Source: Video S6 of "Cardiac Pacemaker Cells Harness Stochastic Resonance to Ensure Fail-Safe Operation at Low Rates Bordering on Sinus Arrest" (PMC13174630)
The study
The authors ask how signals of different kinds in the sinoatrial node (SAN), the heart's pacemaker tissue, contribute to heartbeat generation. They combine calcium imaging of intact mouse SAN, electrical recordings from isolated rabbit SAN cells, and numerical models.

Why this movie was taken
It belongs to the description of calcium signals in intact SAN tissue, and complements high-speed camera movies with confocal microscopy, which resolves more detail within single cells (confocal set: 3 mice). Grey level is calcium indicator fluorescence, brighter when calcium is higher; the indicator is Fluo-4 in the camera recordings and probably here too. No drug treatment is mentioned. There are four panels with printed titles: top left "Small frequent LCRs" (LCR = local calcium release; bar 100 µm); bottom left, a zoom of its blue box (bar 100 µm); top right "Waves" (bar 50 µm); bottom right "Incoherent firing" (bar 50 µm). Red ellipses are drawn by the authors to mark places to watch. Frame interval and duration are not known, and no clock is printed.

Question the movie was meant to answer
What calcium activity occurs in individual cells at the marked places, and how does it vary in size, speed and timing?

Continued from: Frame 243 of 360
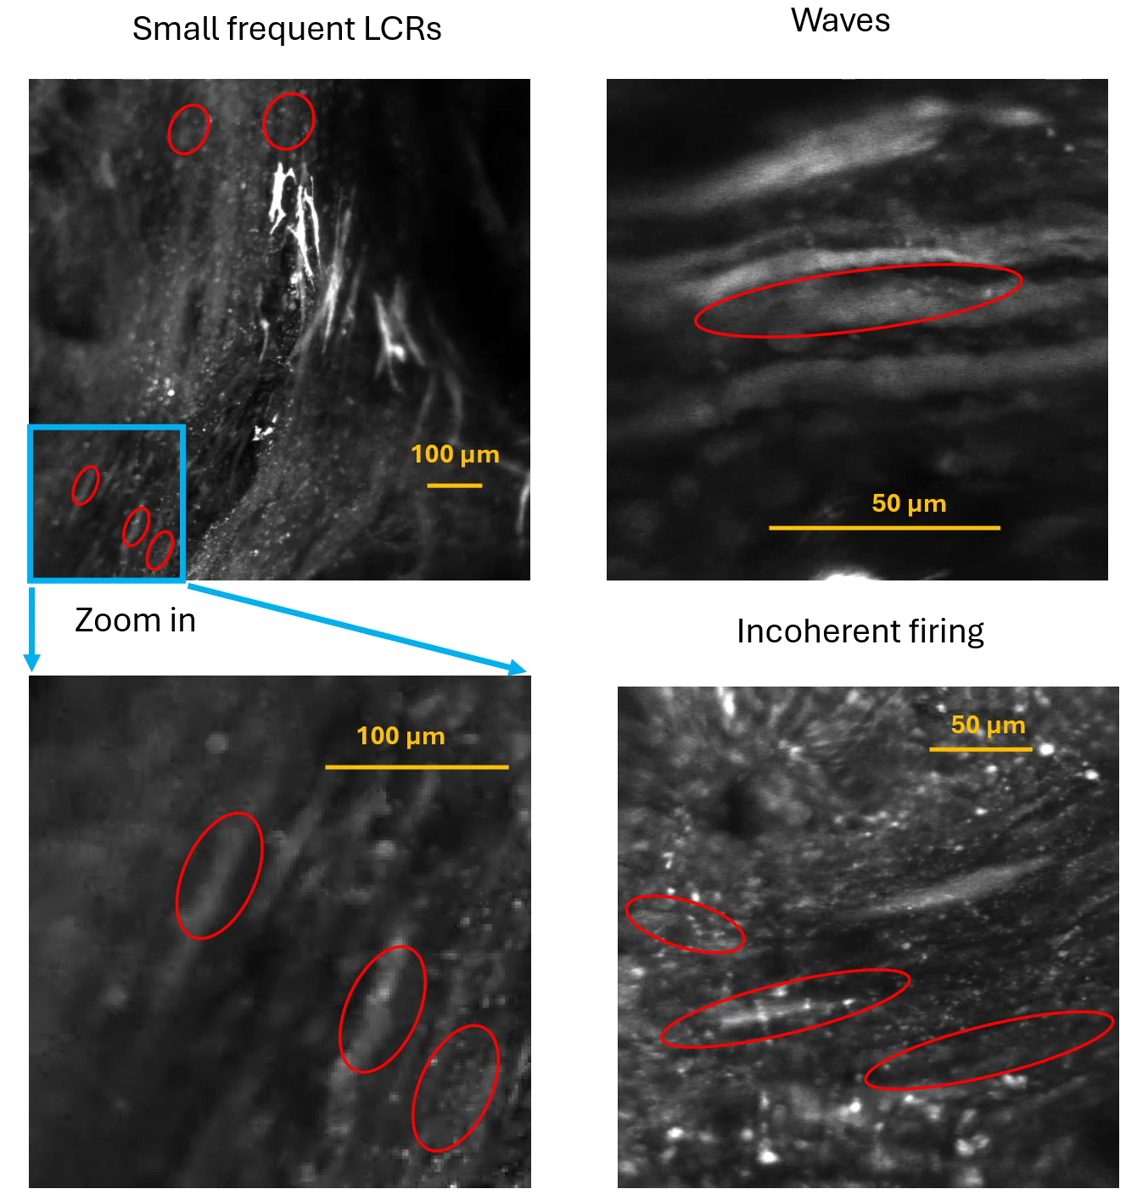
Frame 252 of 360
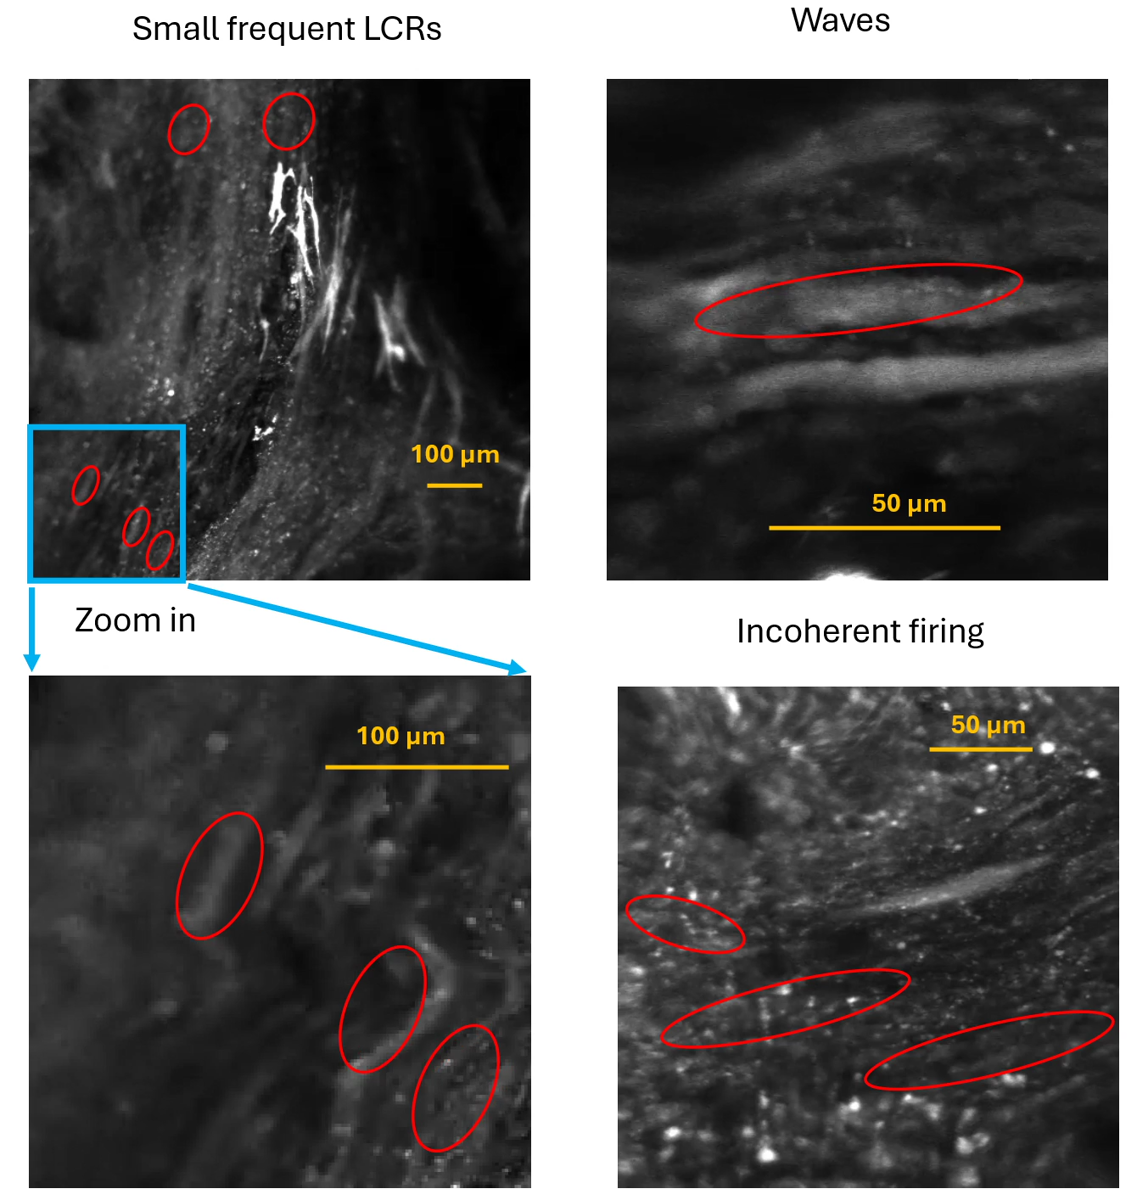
The marked wave cell extends its release leftward as its upper neighbour recovers. Its lit middle and right half strengthen and the signal spreads left, then the stretch just inside its left end darkens again while the middle stays bright. In the thin cell above, the lit zone retreats from right to left until only the left tip glows, consistent with SERCA and sodium-calcium exchange clearing calcium behind the older wave. The uppermost cell dims and the long cell below brightens from its right side. This is the looped event again rather than new evidence for a preferred direction.

In the incoherent-firing tissue, the middle cell goes dark just as the right-hand cell and its band light together, and then they also darken. This close handover occurs once in each pass of the loop, after an apparent restart of the clip. It could reflect delayed coupling or chance, and the repeats do not help to decide.

In the zoom, the right marked cell shows its spot-like release in one image, and the tissue then distorts sideways, as in earlier passes.

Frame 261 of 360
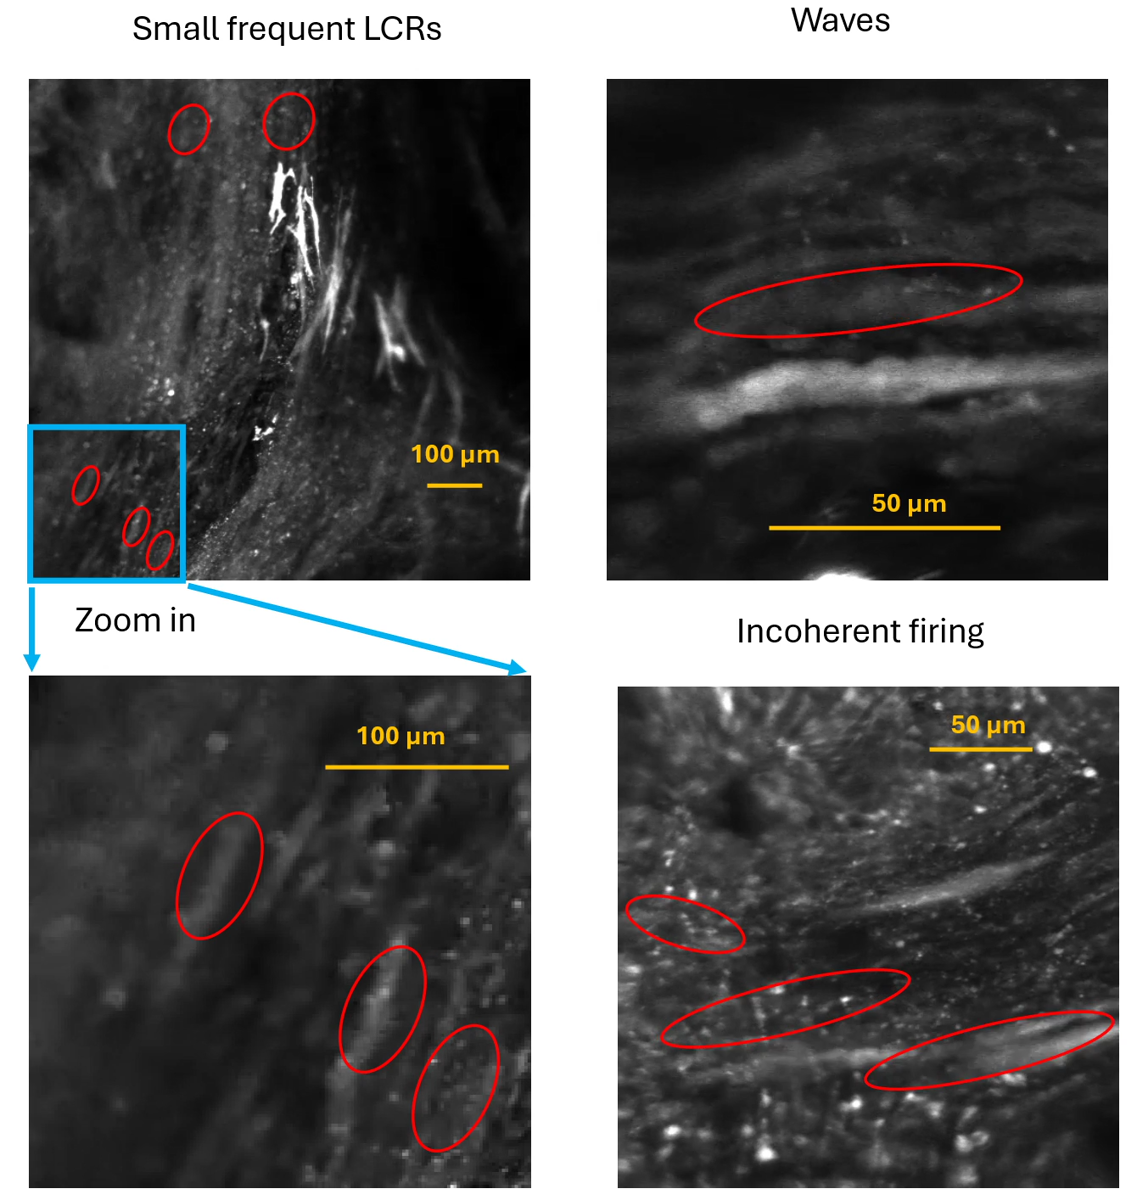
The marked wave cell ends its release as the long cell below carries its own wave to the left. The marked cell's left end darkens first, while its middle and right part fade later, until the whole cell is quiet and the strand to its right has lit. The thin upper neighbour loses its last glow at the left tip. In the long cell, signal extends from the right and middle to the left end, now the brightest part, as expected when released calcium triggers the next ryanodine-receptor clusters. All this repeats the earlier sequence image for image, so it is the looped event again and adds no independent evidence.

In the incoherent-firing tissue, the right-hand cell and its band stay dark, then light abruptly together, with no middle-cell transient in between. Two right-hand events in a row also occur at this point in earlier passes (near frames 34 and 44), so the middle cell is not tied to every right-hand event, though this rests on a single recorded sequence.

The zoom's distortion reverts, fitting brief movement; no local release is seen in this interval.

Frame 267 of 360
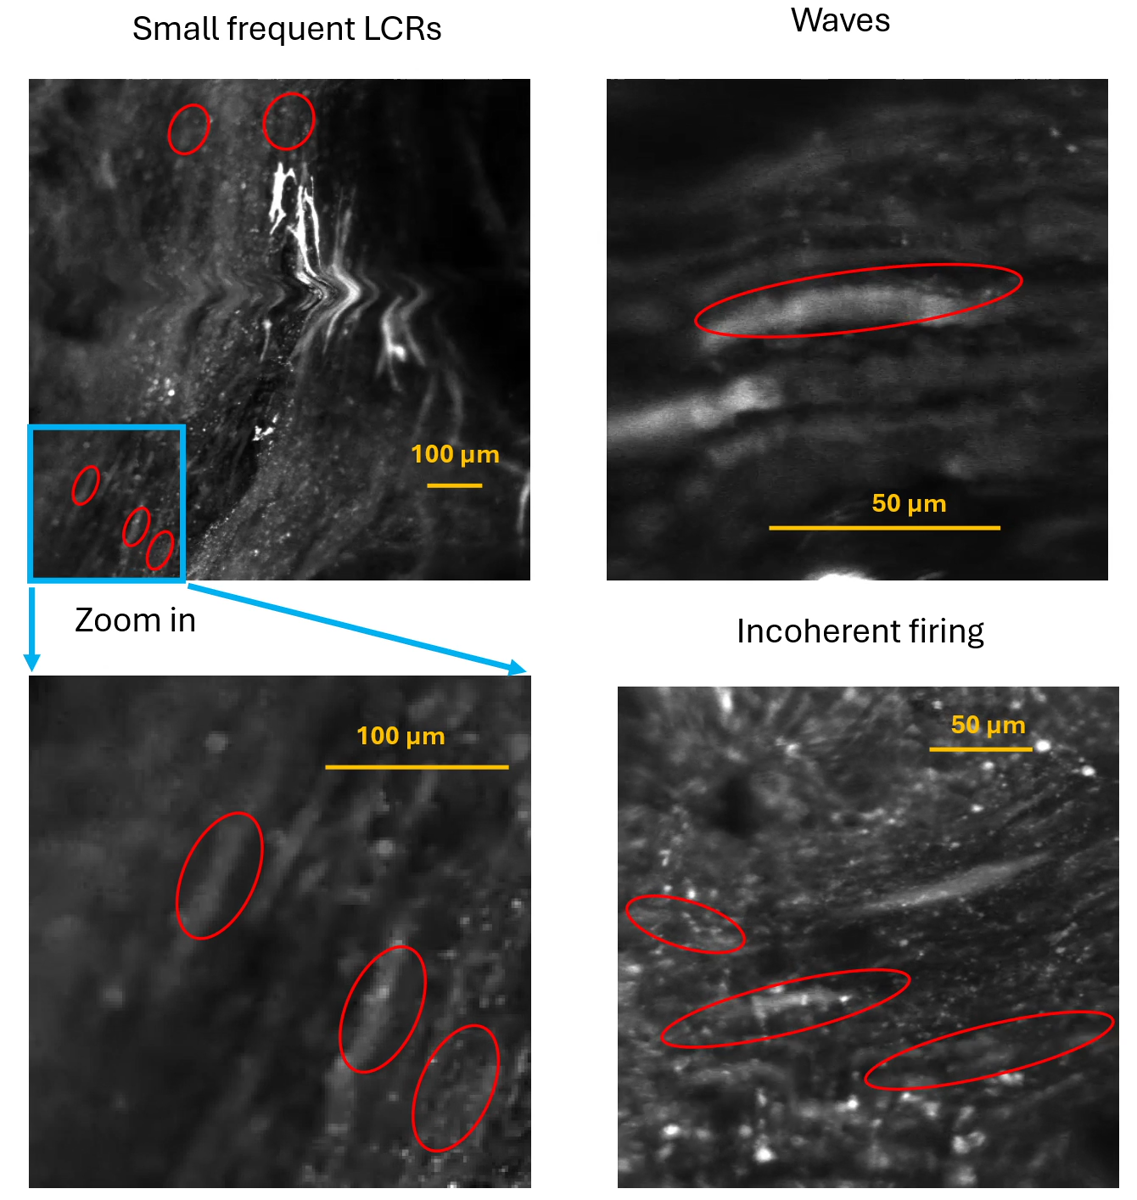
The marked wave cell starts a second release soon after its last and carries it leftward. Its middle and right half light together with the adjoining strand while the left end is still dark; the signal then covers the remaining stretch of roughly 20 µm to the left end, as the right tip and strand dim. Regenerative release with clearance behind the front explains this order. In the long cell below, the right side darkens as the lit zone leaves along its left end. Both waves are the looped events again.

In the incoherent-firing tissue, the right-hand cell and its band go dark abruptly, and the middle cell then lights in its central and right part, as at this point of every earlier pass. Faint patches in and below the right-hand cell accompany it, so the two are not wholly exclusive.

Overview fibres buckle only midway through the scan, shifting sideways by about the same distance across the width of the field before returning. This fits the whole preparation moving briefly, most simply with a contraction, although a disturbance of the stage is not excluded. The affected strip lies outside the blue box, so the undistorted zoom does not test this. No local release is seen in this interval.

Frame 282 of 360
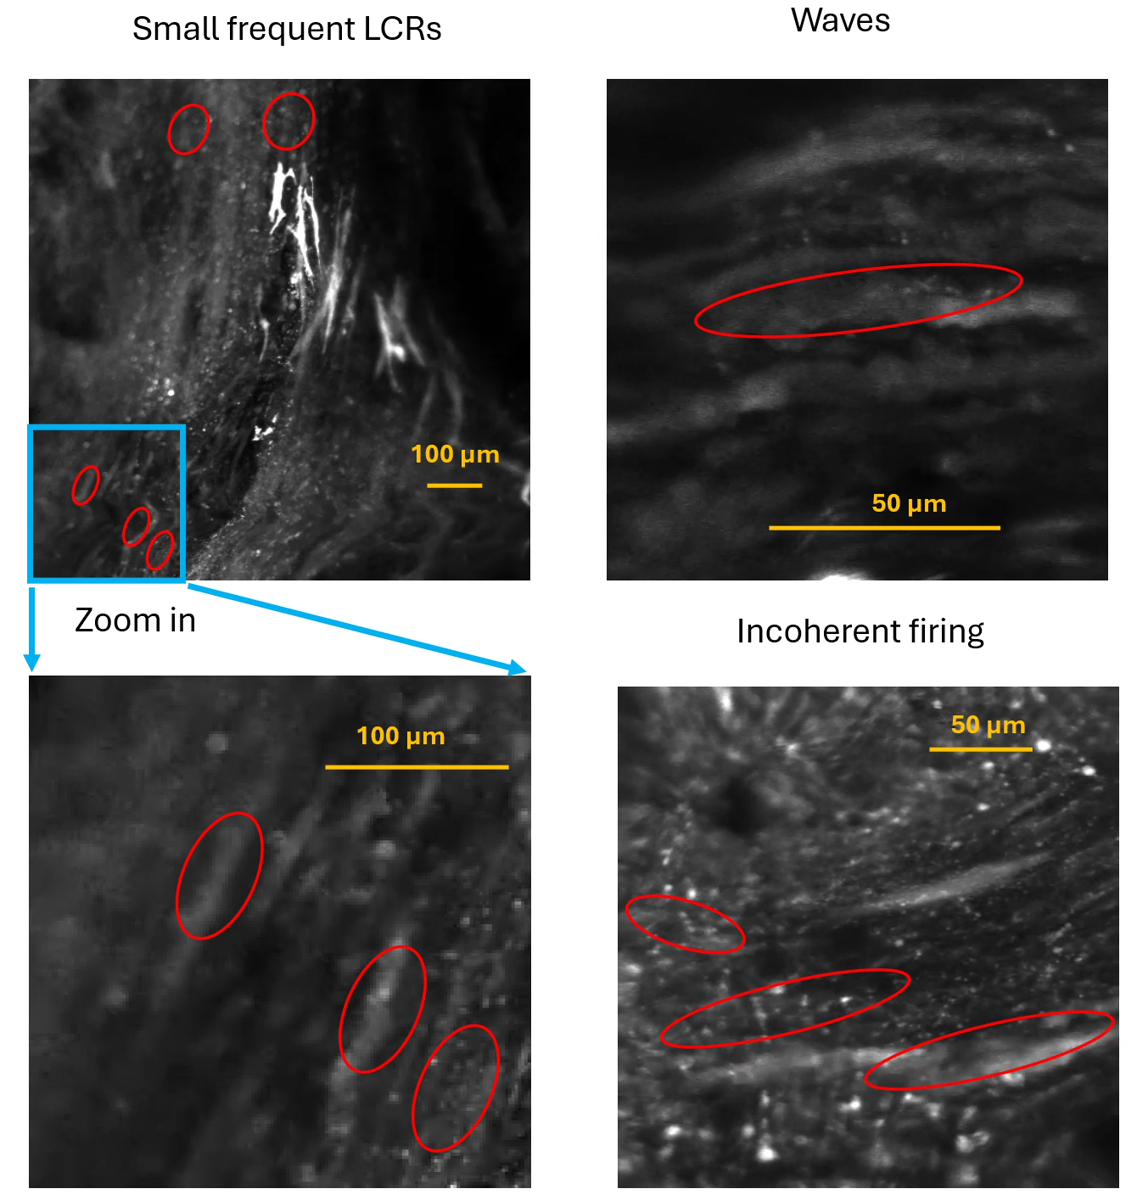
The marked wave cell releases calcium to its left end twice in quick succession, then falls quiet. The left end dims while the middle and right stay bright, then lights again before the signal breaks into patches and disappears, leaving the strand to the right lit. The quick return suggests that ryanodine receptors and local stores at the left end recover while release continues elsewhere in the cell. The long cell below dims, flares briefly at its earlier bright spot and fades, as the uppermost cell brightens slightly.

This same sequence appeared around frames 49 and 169, since the wave clip repeats about every 117 frames. It is now on its third showing and is still a single observation.

In the incoherent-firing tissue, the middle cell's bright zone shifts left and goes dark well before the right-hand cell and its band light together. This is the fixed order of the loop, not a resumed alternation. The left cell barely changes.

The zoom distorts and recovers as before, and the marked sites above it in the overview replay their spot-like releases at the end.

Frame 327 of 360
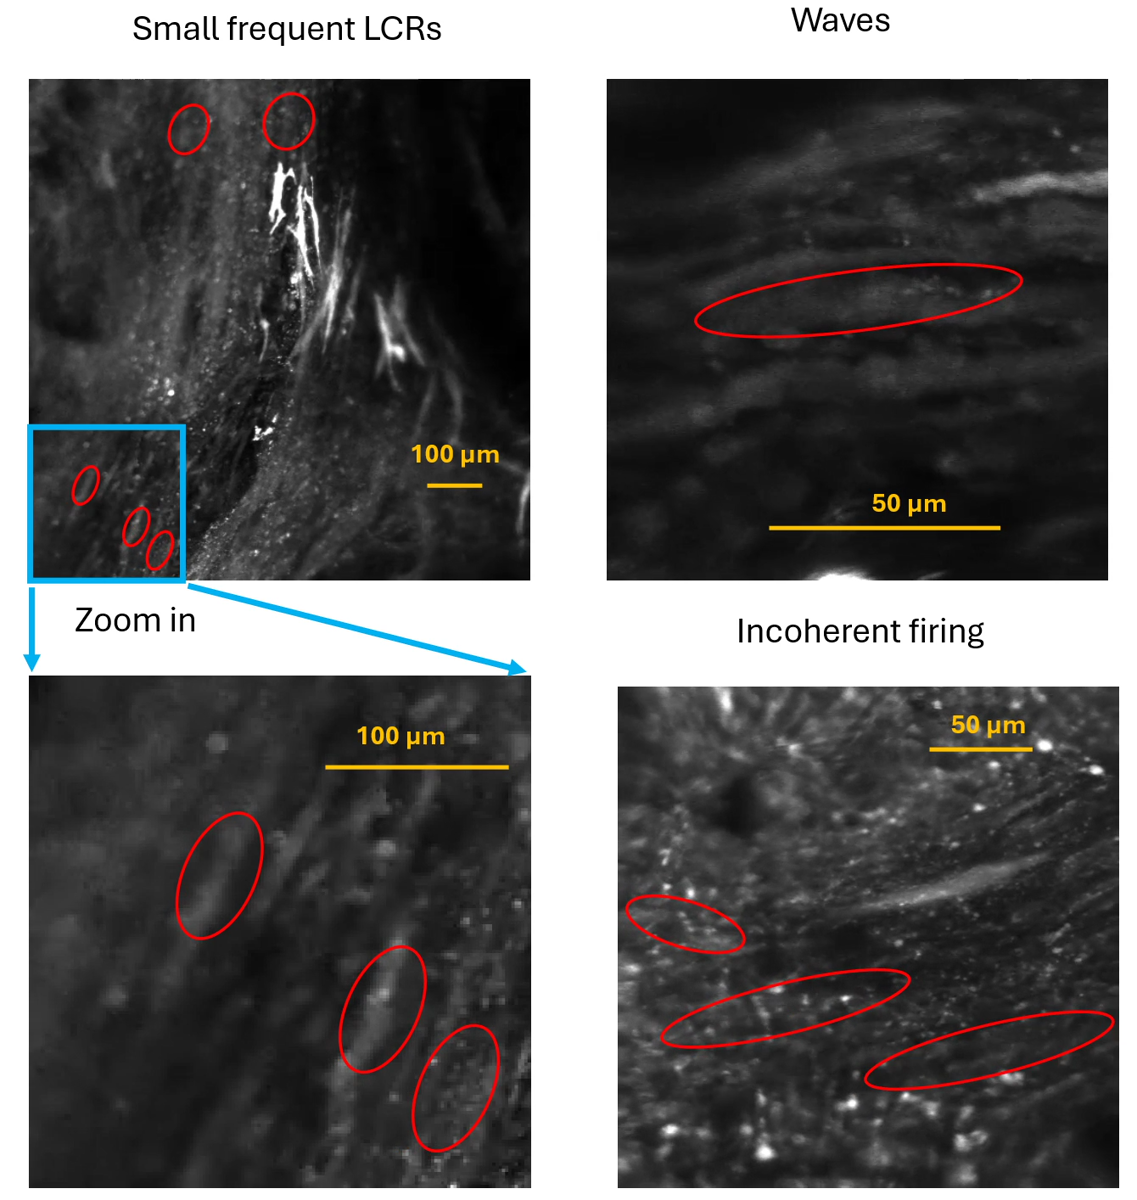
The marked wave cell fires one last release and then rests, while activity shifts to cells above it. As the strand to its right darkens, the middle and left-middle of the cell light brightly; the middle then darkens as the left end and a patch right of the middle remain lit, and a faint patch follows before the cell goes dark, probably while its stores refill. This is a leftward wave with a weaker one behind it. The uppermost cell brightens and fades, and the strand to the upper right lights, dips and relights twice, so its release repeats rather than persisting. This matches the succession before frames 94 and 213, so it adds no independent event.

In the incoherent-firing tissue, the right-hand cell and its band go dark, the left end of the left marked cell brightens, the middle cell fires, and the right-hand pair fires twice before the middle cell lights again, its bright zone shifting left. All are now quiet. This is one more pass of the same loop.

The zoom replays the right marked cell's release and the distortion that follows it, then the bend below the middle marked cell. The overview replays its paired spot-like releases.

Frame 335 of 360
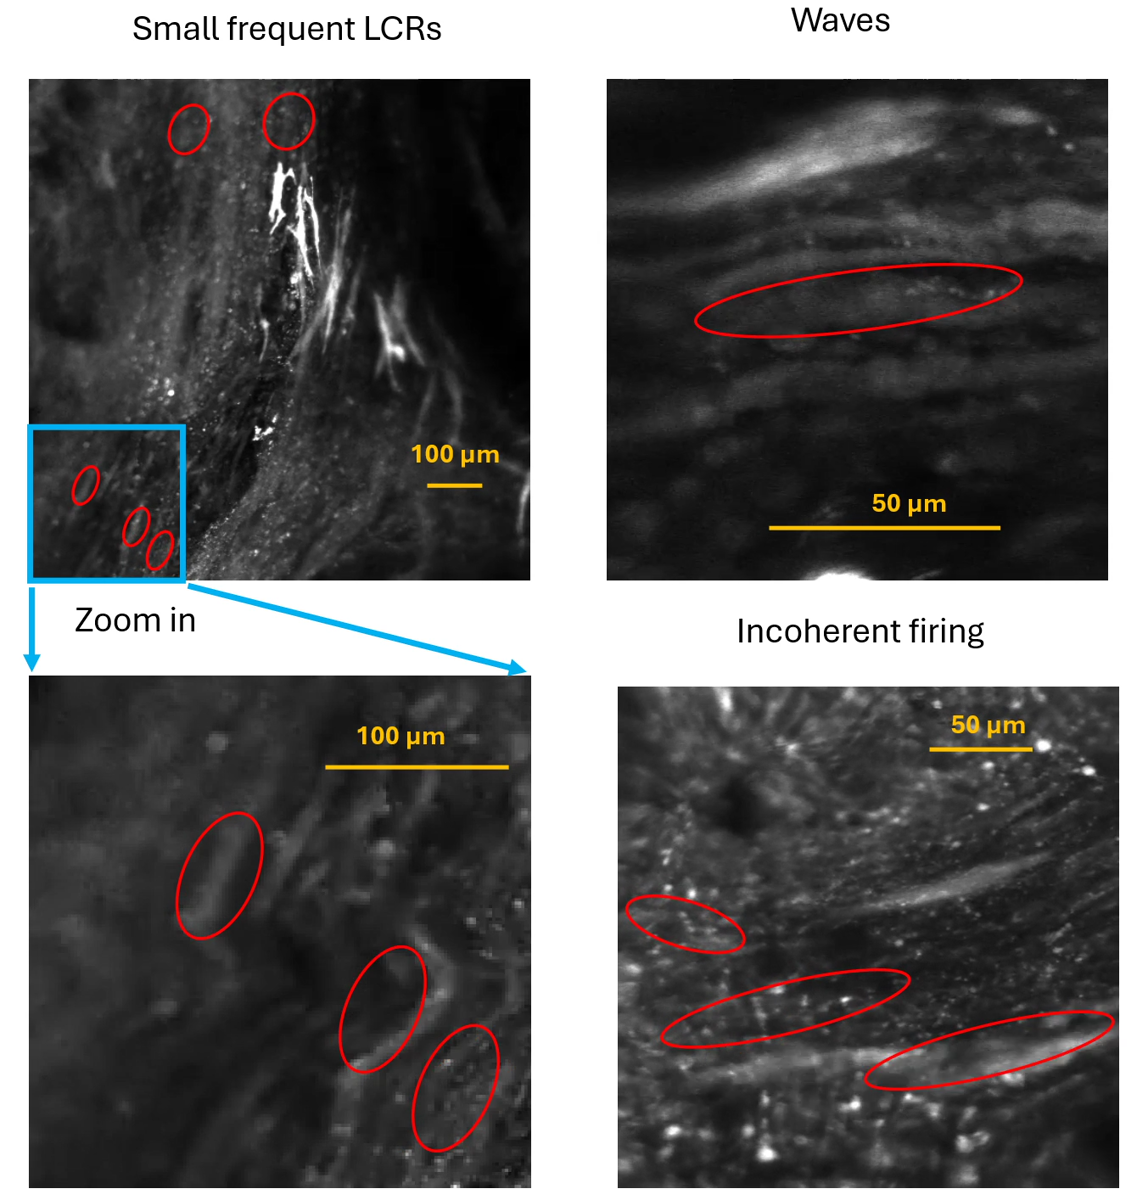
The uppermost cell in the wave tissue is at high calcium again while the marked cell rests. It lights along its visible length as the strand to the upper right goes dark, a broader strip just below that strand glows faintly and the background steps up, all in one image. This is where the clip probably restarts, so one cell taking over from the other is not shown. The wave tissue then stays almost unchanged, partly because each confocal image is held for nearly four movie frames, so a steady glow over a few frames does not by itself show prolonged release. Progressions over several distinct images, as in the waves, are not affected.

In the incoherent-firing tissue, the lower edge of the leftward band and the tissue below brighten while most of the right-hand marked cell is still dark; then band and cell are both lit, with the middle cell quiet. The first lit area has a straight upper edge crossing several cells, so a sudden joint rise caught partway through a scan is likelier than a start at the left.

In the zoom, the right marked cell shows its spot-like release and the tissue then bends, the looped events again.

